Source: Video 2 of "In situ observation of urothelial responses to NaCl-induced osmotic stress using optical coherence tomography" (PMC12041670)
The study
The authors mount and stretch pieces of fresh pig bladder wall, ex vivo, and use optical coherence tomography (OCT) to watch the urothelium, the cell layer lining the bladder, while solutions of different osmolarity are put on its surface.

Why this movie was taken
It records one piece of tissue before and after strong salt. The surface is first covered with a thin layer of deionized water; then 100 µL of 2.07 Osm/L (6%) NaCl is added at the imaged site to replace it. The single panel is a cross-section with no stain or label: grey level is light scattered back by the tissue. In these OCT images the urothelium is normally a layer of lower contrast on top of the more strongly scattering lamina propria. OCT was acquired at 17 frames per second; the movie's playback rate and the moment of addition are not stated. No clock or scale bar is printed; the paper's calibration is about 2.7 µm of optical path per pixel in depth.

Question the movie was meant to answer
Does the urothelium change in thickness or appearance when concentrated NaCl is applied, and if so, how?

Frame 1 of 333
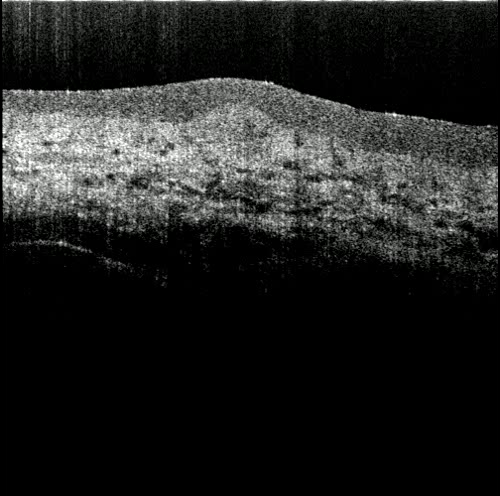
The urothelium forms the upper, less scattering band of this bladder wall, resting on the brighter lamina propria, whose collagen network returns more light. Small dark gaps in the lamina propria are probably vessels, and signal fades below as light is lost with depth. Individual cells are not resolved, but pig urothelium is known to have basal and intermediate cells beneath large umbrella cells. Umbrella-cell tight junctions and uroplakin plaques in the apical membrane normally restrict water and solute passage, so urine can differ greatly from blood in osmolarity.

The experiment challenges that barrier. Salt at about seven times plasma osmolarity should draw water out of the cells and, if it penetrates, out of the tissue beneath, testing whether the layer shrinks, scatters differently or is damaged.

For now the urothelium looks continuous and attached, with a smooth surface, fairly even internal scatter and no splits. It spans roughly 60 µm of optical path on the flatter side and about 110 µm on the slope, if the paper's calibration holds for this display; true thickness is less, after dividing by refractive index. Nothing shows that salt has arrived, so this is probably the deionized-water state. The cells may already be swollen by that hypotonic water, but one frame cannot show it.

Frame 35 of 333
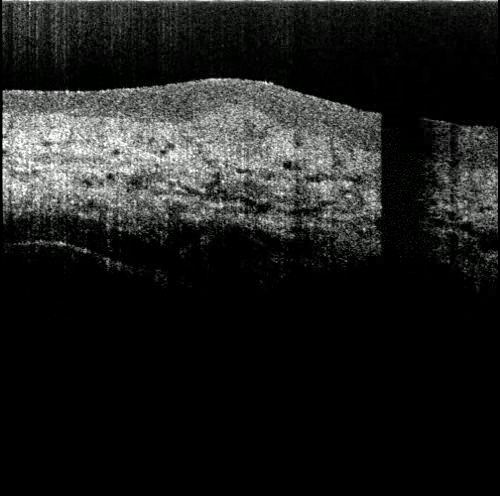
The urothelium is alive inside while holding its shape: its fine speckle flickers from frame to frame, whereas the lamina propria's barely changes. In fresh pig bladder such flicker has been traced to movement within urothelial cells (PMC8363479), so organelles here are probably still moving. The surface, lower border and dark gaps in the lamina propria keep their places and brightness, so the cells are neither swelling nor shrinking measurably under what is probably still the deionized water. Either they had already adjusted to it, or the apical barrier lets water in too slowly to show over this short stretch. That gives a stable baseline for judging the salt response.

By the last frame, a gap cuts through every layer at once on the thicker, sloping side. This is lost light, not a wound: its near edge is straight and vertical, and the tissue surface resumes at its former height beyond it. The pipette or the incoming drop is probably blocking or bending the beam, which would mark the NaCl addition. The urothelium still in view keeps its thickness, so no osmotic response can be claimed yet, and the tissue in the shadow cannot be judged.

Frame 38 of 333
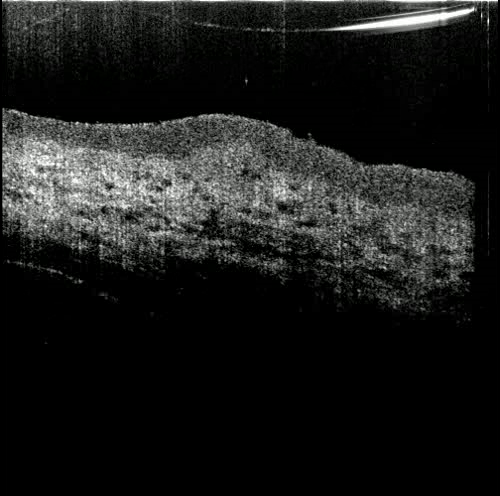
The salt drop has now almost certainly reached the urothelium, beginning the osmotic challenge. Its curved edge meets the epithelium on the slope beside the crest, creeps toward the crest, then spreads across the rest of the visible surface by the last frame. This supports reading the earlier shadow as the approaching pipette or drop.

The tissue has not visibly shrunk or swollen yet. It appears deeper and tilted because light travels more slowly in the liquid than in air, so a thicker stretch of drop pushes the image further down; the displacement under the drop's first edge is what that delay alone predicts. The urothelium keeps its starting thickness along the flatter stretch, and the gaps in the lamina propria lie as far below the surface as before. Water has probably begun leaving the umbrella cells, but too little to register.

A small projection now marks the slope where the drop's edge passed, perhaps debris or a slightly lifted surface fragment; there is no clear detachment.

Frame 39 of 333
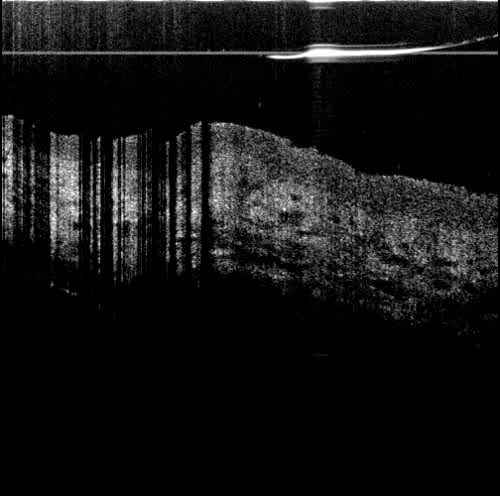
The urothelium is still in the first moments of salt contact, with no osmotic response yet. Dark bands cut through urothelium and lamina propria together over the flatter stretch, but the cells have not split apart: between the bands, the surface still follows the same shallow curve and the layer looks no thinner where its lower border can be read. The moving liquid surface is probably deflecting light or washing out the signal column by column.

The far slope, previously hidden in shadow, is visible again, and its epithelium is continuous and attached. The whole tissue image lies slightly deeper again, more likely from added liquid than from tissue movement.

The two layers contrast less around the crest, mainly because the lamina propria there looks dimmer. A real scattering change is possible, but uneven illumination explains it better in a single frame. Water loss through the umbrella cells may have begun, but is not yet measurable.

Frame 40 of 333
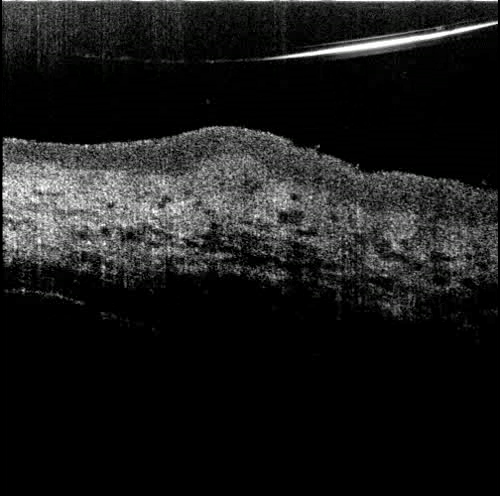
The urothelium comes through the arrival of the drop intact and still shows no osmotic shrinkage. The dark bands have vanished within one frame, leaving an unbroken surface and lower border across the flatter stretch, so light was being lost at the moving liquid surface and the cells had not split apart. The layer keeps its starting thickness there, about 60 to 75 µm of optical path, and is thicker toward the crest as before.

The lamina propria around the crest is bright again and its boundary with the urothelium is readable, so its earlier dimming was probably uneven illumination. Both layers return less light than before the drop, as expected with deeper liquid above them. The lamina propria's dark gaps keep their depth below the surface, giving no sign of compaction.

Water is probably starting to leave the umbrella cells down the osmotic gradient, but the salt may still be mixing with the deionized water. This makes a useful early reference: the urothelium is still the dimmer layer everywhere, and its thickness matches the water state.

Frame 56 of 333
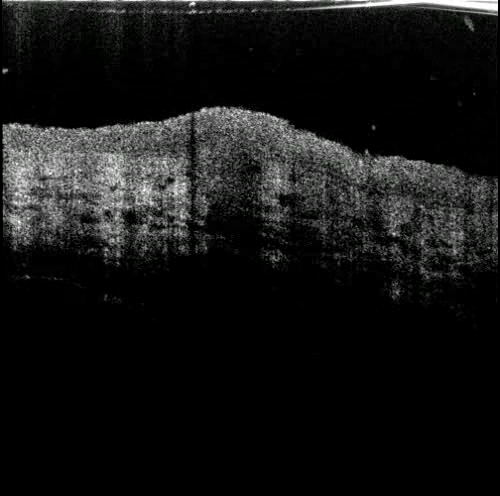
The urothelium responds to the salt almost at once: it scatters more light while keeping its thickness. Over the crest and slope the lamina propria starts to dim within a few frames of the last note, and by frame 44 the epithelium's upper part already outshines it; the flatter side follows by about frame 55. One layer brightens as the other dims, so a general change in illumination cannot explain it. Water leaving the cells is probably concentrating proteins and organelles, increasing refractive-index contrast so that less light reaches the collagen. Early cell damage could do the same.

The lamina propria breaks into brighter and darker columns with sharp vertical edges. The likeliest reason is a patchwork of overlying cells that attenuate light unequally, perhaps umbrella cells responding at different rates.

The epithelium has not measurably shrunk, and the lamina propria's gaps keep their depth. The tissue image rises by about what a draining, thinner liquid layer would cause, so no tissue movement is needed. Particles now appear in the liquid, possibly shed cells, though none is clearly seen detaching. The narrow dark line beside the crest is a shadow beneath a fleck on the liquid surface, not a tear.

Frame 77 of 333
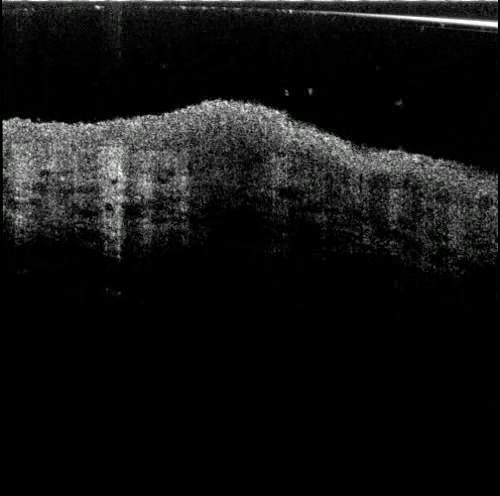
The urothelium's scattering response is deepening, still without measurable shrinkage. Its upper part brightens further along the crest and both flanks, and the bright zone on the crest extends from about 43 to 51 µm of optical path below the surface. The lamina propria beneath dims again, so the epithelium is now clearly the brighter layer over the crest and slope, and about matches or exceeds the collagen on much of the flatter side. This spread from the lumen fits umbrella cells losing water first and deeper cells following, concentrating the cells' contents. Early cell damage remains possible.

One narrow strip of the flatter side resists: its epithelium brightens less and the lamina propria beneath stays bright between sharp edges. The liquid surface shifts while this strip stays put, so it belongs to the tissue, perhaps a patch of less affected cells.

On the flatter side, the epithelium's thickness and the depth of the lamina propria's gaps stay almost unchanged, so neither layer is clearly compacting. The tissue image's small rise matches the shortening liquid path. The dark line beside the crest has faded completely, confirming that it was a shadow. Particles drift past, but the epithelium remains continuous, with no visible detachment.

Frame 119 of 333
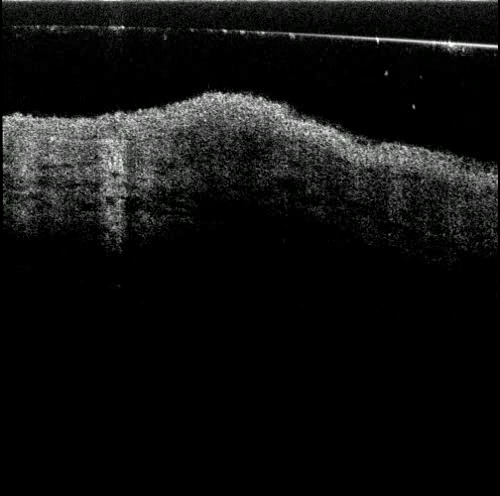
The urothelium's optical response is slowing, and movement inside its cells appears to be dying down. The epithelium brightens only a little more and the lamina propria under the crest and slope is close to its dimmest, so most of the optical change there is complete. The bright zone still reaches deeper on the crest, from about 51 to 65 µm of optical path, which fits water loss passing from umbrella cells to the cells beneath.

The epithelium's speckle, which flickered before the salt, becomes about as steady from frame to frame as that of the lamina propria. Crowding of a dehydrated cytoplasm would slow organelles, and hypertonic shrinkage is known to raise crowding and hinder transport (PMC11581439); dying cells would look the same, and stronger steady scatter may contribute.

On the flatter side, the epithelium's base shows as a thin bright line at nearly its earlier depth, so any thinning is at the limit of reading. The lamina propria's gaps become fainter there, probably because they are less well lit. The tissue image rises about as much as the thinning liquid predicts, so swelling need not be invoked. The epithelium remains continuous. Its surface looks slightly ragged near the dip, and particles still drift past, but no cell is seen detaching.

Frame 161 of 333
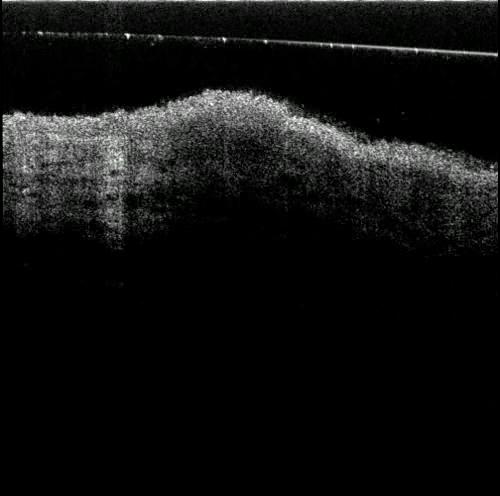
The urothelium's scattering response has levelled off, while the layer begins to thin and its luminal surface loosens. Over the crest and far slope the epithelium stays the brighter layer and its contrast with the dim lamina propria changes little. On the crest the bright zone extends a little deeper, now covering most of the layer, so the deeper cells have probably lost water too. The epithelium's speckle is now as steady as the collagen's or steadier, so movement inside the cells has probably slowed greatly or stopped.

On the flatter side, the bright line at the epithelium's base has come a few micrometres closer to the surface. This is the first sign of shrinkage, consistent with water loss, but it is near the reading error.

Along the slope and dip, the surface loses its sharp edge late in this stretch, and a thin, patchy fringe of weak scatter now lies just outside the bright epithelium. Umbrella cells may be shrinking unevenly, loosening or starting to shed, but settled debris or surface mucus could look similar. Particles cross the liquid, yet none can be traced to a detachment site. The liquid surface falls while the tissue image rises slightly, as a shorter liquid path predicts.

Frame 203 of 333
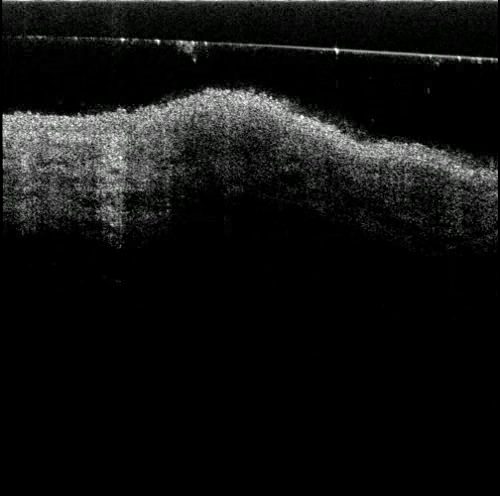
The urothelium's luminal face is loosening further while the optical response beneath holds. Along the slope, the dip and beyond, the weakly scattering fringe becomes more continuous and thicker, and from about frame 190 a thin one also borders the crest's near flank. It keeps to the same contour, which argues against drifting debris. Swelling, fragmenting or partly lifted umbrella cells are likely, though released mucus or cell contents would look similar. The fringe's own speckle changes from frame to frame while the epithelium beneath stays steady, so its material is probably loosely held. Larger clumps cross the liquid and some gather at its surface. They could be shed epithelium, but none is seen leaving the tissue.

On the flatter side, the epithelium brightens only slightly, having responded long before. The line marking its base blurs but stays at about the same reduced depth, so the slight thinning persists without clear further progress. The lamina propria beneath begins to return a little more light, perhaps because the thinner epithelium passes more. Water loss and cell damage both remain possible causes. The liquid surface falls a little while the tissue hardly moves, so there is no bulk displacement.

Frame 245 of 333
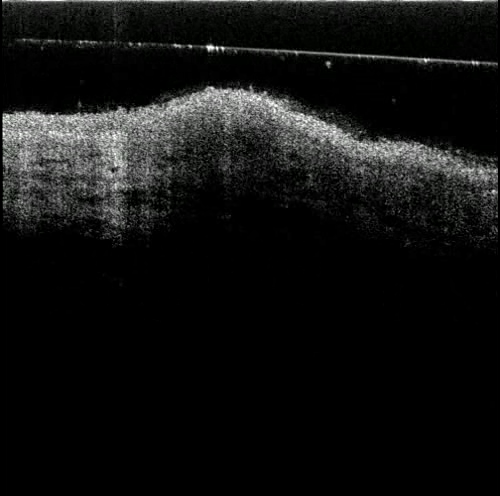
The urothelium's surface layer continues to loosen, while the deeper optical response holds near its plateau. The weakly scattering fringe thickens along the slope, the dip and the far side and persists on the near flank of the crest. It still follows the epithelial contour, which fits swollen, fragmenting or partly lifted umbrella cells better than settling debris, though released mucus or cell contents remain possible. Particles pass through the liquid, but none is seen detaching.

On the flatter side, the epithelium now appears slightly thinner: in the clearest strip its base has come about 10 to 15% closer to the surface over the movie so far, or more. A dark gap in the lamina propria below has risen toward the surface by a similar small distance, which supports real thinning of the epithelium over a blurred border. Water loss and loss of surface cells are both possible. Small dark gaps in the lamina propria persist, so the vessels have not visibly collapsed. The lamina propria here keeps slowly regaining brightness, as expected if the layer above attenuates less light, though clearing of the collagen by salt could contribute. The tissue image otherwise hardly moves as the liquid thins.

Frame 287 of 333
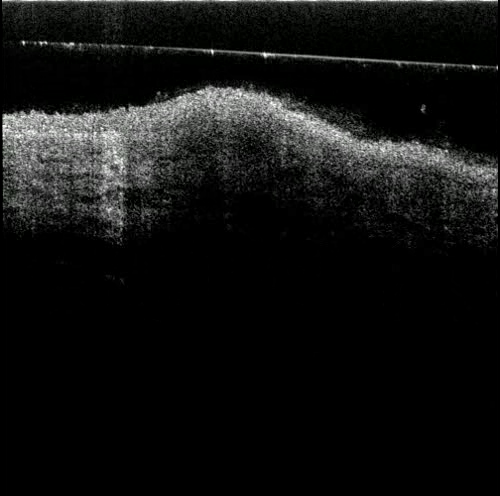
The urothelium's luminal surface is now probably lifting away in places, while the deeper optical response stays on its plateau. On the slope past the crest, the weak fringe extends farther into the liquid and looks looser and wispier, and a faint tuft stands off the far side. On the crest's near flank a thin fringe persists, with a small clump at its outer edge by the end. This patchy lifting fits umbrella cells or their fragments losing attachment after osmotic injury; released mucus remains possible, and no piece is seen breaking free. The bright epithelium beneath stays continuous and its speckle steady, so the deeper layers have not visibly detached and movement inside them has not resumed.

On the flatter side, the thinning continues slowly. The epithelium's base is sharper again, about a fifth nearer the surface than before the salt in the clearest strip, and the gap in the lamina propria beneath has risen a little more. Water loss or surface-cell loss could each explain it. That gap loses contrast late, more likely through a small plane shift than vessel closure.

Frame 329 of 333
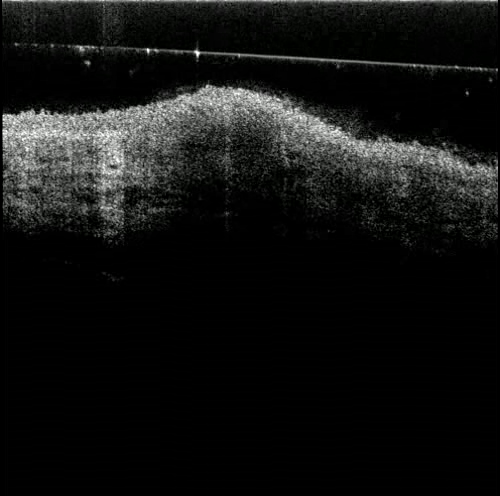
The urothelium nears the end of the recording injured at its luminal face but still in place as a layer, its scattering response on the plateau. Past the crest the weak fringe stays attached and wispy, and faint tufts still stand off the far side, which fits umbrella cells or fragments partly lifted by osmotic injury. The small clump on the crest's near flank brightens briefly and is gone by about frame 304, leaving a diffuse fringe; it may have detached or crossed the imaging plane, and no later particle can be traced to it.

On the flatter side, the epithelium is about a fifth thinner than before the salt, roughly 50 to 60 µm of optical path against 60 to 75. The gap in the lamina propria beneath has come nearer the surface by a similar amount, so the collagen has hardly compacted and most of the loss lies in the epithelium, from water loss or surface-cell loss. Concentrated cytoplasm would lengthen the optical path, so true thinning may be slightly greater. The gap itself is distinct again, so its earlier fading was not vessel closure. The lamina propria here keeps regaining brightness, and its top edge stands out as a bright line. Strong salt therefore changed the urothelium's appearance much more than its thickness.

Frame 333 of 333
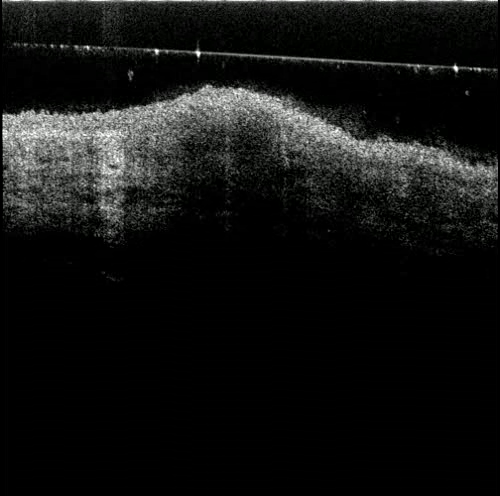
The urothelium does not visibly change over these last few frames, so the injured state holds to the end with no sign of recovery or further breakdown. The bright epithelium, its bumpy luminal surface and the weak fringe past the crest all stay in place, and the thinned layer on the flatter side keeps its depth. The dark gap in the lamina propria also persists.

One clump in the liquid above the flatter side brightens while another fades. The brightening one was already suspended there, so it is drifting into the imaging plane and is not freshly shed from the epithelium below.

This steadiness probably means that most of the water loss able to alter scattering here has already happened, though so short an interval would miss slow change. The epithelium's speckle, lively before the salt, is still as steady as the collagen's, so movement inside the cells remains slowed or stopped. That could be a crowded, dehydrated cytoplasm or cell death; which it is, and whether it would reverse in isotonic fluid, cannot be judged from this recording.

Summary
The urothelium normally limits water and salt exchange through umbrella-cell tight junctions and uroplakin-rich membranes. No clock is printed, so times are frame numbers; if each frame is one 17 Hz acquisition, the movie lasts about 20 s. Before salt (frames 1 to about 34), the epithelium was a smooth, stable, weakly scattering layer whose speckle flickered, as expected from movement inside living urothelial cells (PMC8363479). The drop arrived around frames 35 to 40; dark bands at frame 39 were lost light, and the layer was intact at frame 40.

The response began almost at once. The epithelium scattered more while the lamina propria dimmed, and their contrast reversed by frame 44 over the crest and slope and by about frame 55 to 60 on most of the flatter side. The bright zone spread downward from the lumen, and most of the change was over by about frame 119. Water loss probably concentrated the cells' contents, though early damage could contribute. By then the epithelium's flicker had largely stopped. The flatter epithelium then slowly thinned, the lamina propria there partly regained brightness, and from about frame 155 a weakly scattering fringe grew along the luminal surface, probably loosened umbrella cells or fragments. The deeper epithelium stayed attached, and no recovery appeared.

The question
The movie answers yes: appearance changes strongly and quickly, thickness slightly and later. Comparing frames 1, 56 and 333, the urothelium goes from the dimmer to the brighter layer over the crest and slope, and its smooth surface becomes rough and fringed (frames 245 and 333).

On the flatter side, optical thickness falls from roughly 60 to 75 µm to 50 to 60 µm, about a fifth, mostly after frame 119. The change is only a few pixels, but a gap in the lamina propria rises toward the surface by a similar amount. Over the crest the base is lost, so thickness there cannot be judged. In the paper's other movie, whose solution is not stated here, urothelium under added liquid stays the dimmer layer, thickens and keeps flickering; its surface also becomes bumpy. Adding liquid alone therefore does not explain the reversal, but it could explain some roughness. That movie is different tissue and not a proven isotonic control.

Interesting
1. The epithelium's flicker fades as it brightens, as if movement inside the cells slows or stops. Confidence that the speckle steadied relative to the collagen is fairly high; in the cause, moderate, since stronger static scatter could hide remaining motion. Test: rinse with isotonic saline to see whether flicker returns, with viability dyes.

2. A narrow strip of the flatter side kept its lamina propria bright between sharp, fixed edges, as if the cells above responded less. Confidence that it belongs to the tissue is fairly high; that it follows umbrella-cell borders, low. Test: three-dimensional OCT with uniform salt delivery, then cell-border staining of the same area.

3. A patchy fringe forms outside the bright epithelium, as if umbrella cells lift while deeper layers hold. Confidence that something extends from the surface is fairly high; that it is cells, moderate, since mucus or released contents could look alike. Test: fix tissue at successive times for electron microscopy, uroplakin and mucin staining, and collect the fluid for cell counts.

